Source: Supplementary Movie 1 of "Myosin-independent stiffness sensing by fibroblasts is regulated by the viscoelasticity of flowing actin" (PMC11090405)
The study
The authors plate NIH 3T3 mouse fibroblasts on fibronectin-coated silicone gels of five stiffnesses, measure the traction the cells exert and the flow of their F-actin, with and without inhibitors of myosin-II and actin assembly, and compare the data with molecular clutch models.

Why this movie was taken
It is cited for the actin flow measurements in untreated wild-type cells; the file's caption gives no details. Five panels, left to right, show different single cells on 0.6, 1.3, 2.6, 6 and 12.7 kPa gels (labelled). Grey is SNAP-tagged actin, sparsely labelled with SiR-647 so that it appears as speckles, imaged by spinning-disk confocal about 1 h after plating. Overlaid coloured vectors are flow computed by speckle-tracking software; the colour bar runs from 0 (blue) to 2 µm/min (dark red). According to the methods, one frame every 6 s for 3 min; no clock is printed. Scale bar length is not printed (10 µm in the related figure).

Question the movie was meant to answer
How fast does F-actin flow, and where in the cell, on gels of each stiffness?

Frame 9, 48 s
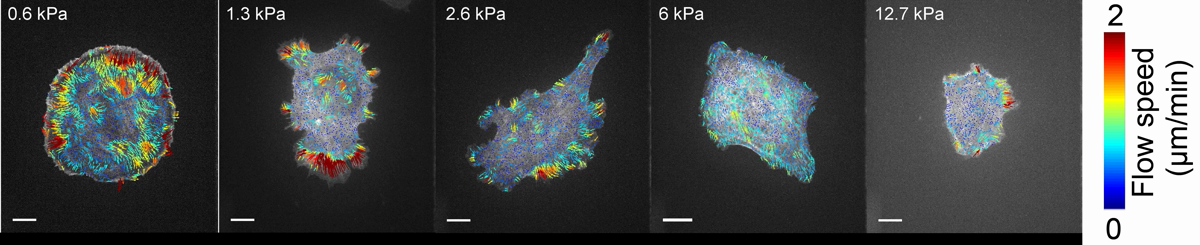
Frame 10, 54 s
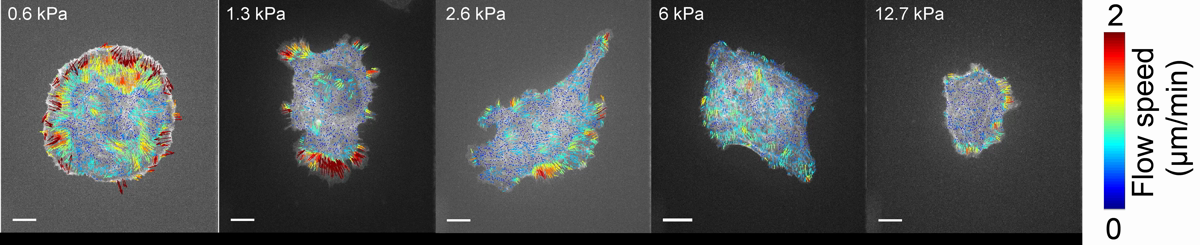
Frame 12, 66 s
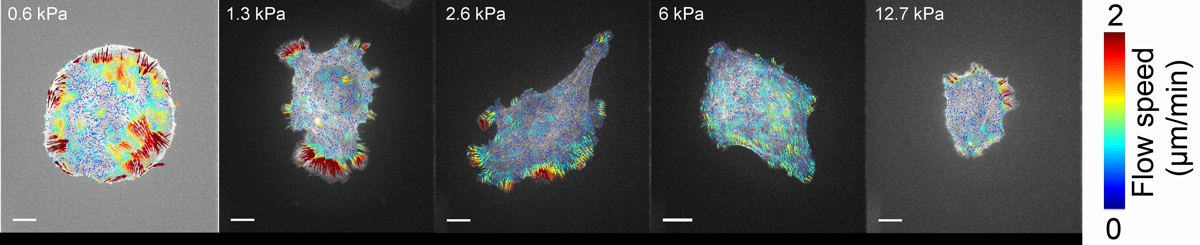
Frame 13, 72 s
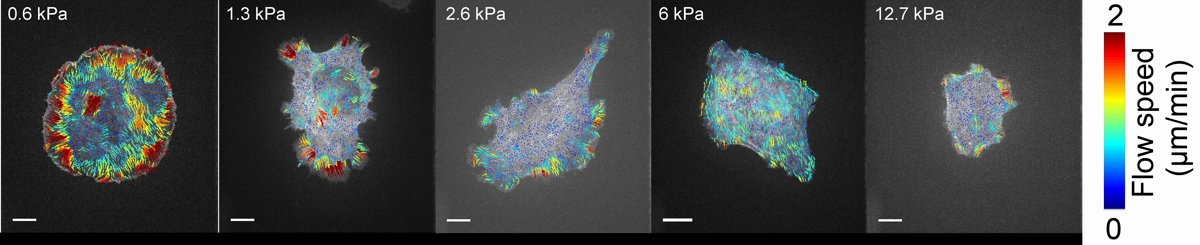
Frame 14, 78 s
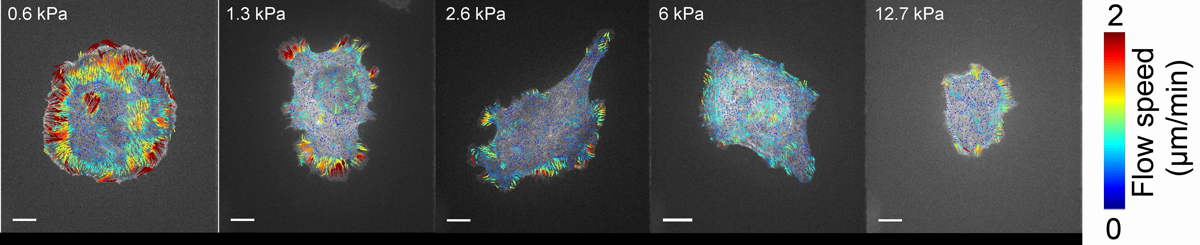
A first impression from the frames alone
The inner fast-actin island returns to nearly the same site and grows. Notes 6-17 treat the islands as separate and probably mistracked. In the close-ups a small fast patch is already present at 42-60 s. It becomes a ceiling-speed island at 72-78 s, is absent at 84 s, and returns at 90-96, 108-120 and 138-180 s, each time within roughly 5 µm of one site (10 µm scale bar assumed). By 168 s it is the largest fast region inside the cell. Random mismatching should not favour one place. Either a real local structure keeps moving there (a contractile actomyosin node, actin above the nucleus, or gel and cell moving together), or a fixed feature such as a speckle-poor region keeps misleading the tracker. Both differ from scattered noise. No myosin or nuclear marker separates them.

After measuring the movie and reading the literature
Recurring inner fast-actin patch: possibly a tracking artefact
In one cell on the softest gel, a patch of apparently fast actin is centred near one inner spot in 13 of 23 distinct flow maps, but some of its reported returns are copied video frames and it keeps changing direction, so a tracking error is more likely than real motion, though this could not be tested directly.

The deciding test is missing: raw speckles could not be followed by hand, because vectors hide them, and my grey-image substitute failed its control. What follows concerns one cell.

A spreading fibroblast normally moves actin inward fast at its edge and slowly in the middle. Here the overlay shows a fast patch about 18 um inside the edge, beside a round darker area. It is centred within about 5 um of one site in 13 of 23 distinct flow maps, reaches 1.95 um/min at 72 s, falls to 0.78 at 84 s and 0.80 at 126 s, and is near the ceiling from 138 s. No other interior place is hot as often.

The movie misleads, however. In this panel displayed frames at 66, 102, 132 and 144 s repeat 24, 78, 72 and 108 s, and 12 and 18 s are identical. The last three frames share one vector field, as do the first two. Some reported returns are thus replays. Growth is not steady: area shrinks from 300 to 82 px, vanishes at 126 s, then jumps to 565-1116 px.

Is it real motion? Vectors at the site turn from about 60 degrees to horizontal, then 115, 150-130 and 10-20, though the same measure was right in only 42 of 66 edge controls. Interior hot area rises late in 8 of 9 cells that have any, one only marginally; 7 of the 9 are myosin-inhibited. In this cell interior speed rises as image quality falls. These favour mistracking, which a 2.1 um correlation length and three-frame averaging could spread into patches (inference).

Other measurements speak against it. Hot area does not follow signal-to-noise significantly (p 0.055); the large 72 s island appears at good quality, and quality was already poor before the late jump. An apparent late loss of image similarity mostly involved copied frames and is discounted. Islands 10 um wide are also awkward. Random rotation matches the overlap in 20-28% of trials at the 1.5-1.8 thresholds using all episodes, but p is 0.003-0.005 at lower thresholds if episodes are chosen after the fact.

I put tracking error at 0.55 and real motion at 0.30. The cause is untested. The paper measures the outer 5 um and prints interior hot spots without comment in what I read, so its edge results do not rest on this patch. Known contraction pulses (PMC7710677) are the nearest biological parallel. The firm result is that Movie 1 contains replayed frames.

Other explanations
(a) Real local motion (contractile node, vertical movement, actin over the nucleus, cell and gel moving together), about 0.30. For: interior maximum; with episodes picked to include the site, a random-rotation null gives p 0.003-0.005 at thresholds 1.2 and 1.5, 0.11 at 1.8. Against: all episodes give p 0.20-0.28 at 1.5-1.8, while a planted recurrent disc gives p 0; at 1.2 all episodes give p 0.05 and 0.00 but the site is not the maximum (6 against 7 or 9). Direction unstable. Islands occur in 7 of 10 blebbistatin-treated cells measured, so myosin is not required for islands in general; this cell had no marker.
(b) A fixed feature misleading the tracker: a sub-form of the best explanation, roughly half of its 0.55. The site lies left of the round dark area (a check image); no contrast deficit at the site was measured.
(c) Stage drift or whole-cell motion, about 0.03: surrounding vectors stay slow.
(d) Scatter without site preference plus copied frames, about 0.12: not excluded by the all-episode null.

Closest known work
PMC11090405 (source, opened): same data, uncommented interior hot spots. Nearest other: PMC7710677 (opened in part): repeated local Rho/myosin contraction pulses in adherent U2OS cells, citing matrix-dependent pulse frequency. Same: repeated local events away from the edge. Different: it has Rho and myosin sensors and no speckle flow; here there is no marker. PMC11987581 (opened in part): superimposed flows and label exchange confound image-correlation flow; other algorithm. PMC11966648, PMC11378911, PMC5354522: abstracts only. Left as new, if real: a direction-changing fast-flow patch at one inner site, in one cell. Six searches found no paper on interior islands in speckle flow maps.

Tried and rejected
Masked grey displacement: control failed, not used. Structure-tensor orientation scattered at edges; autocorrelation used instead, right in 42 of 66 edge cases. Grey decorrelation at frames 22-26: dropped as evidence because the pairs include copied frames. Rotation null: depends on threshold and episode choice, both reported. Display brightness: background level correlates with hot fraction (rho -0.50, p 0.015) but not mean speed (0.27, p 0.21); left open. Inpainted grey images showed no visible structure at the site.

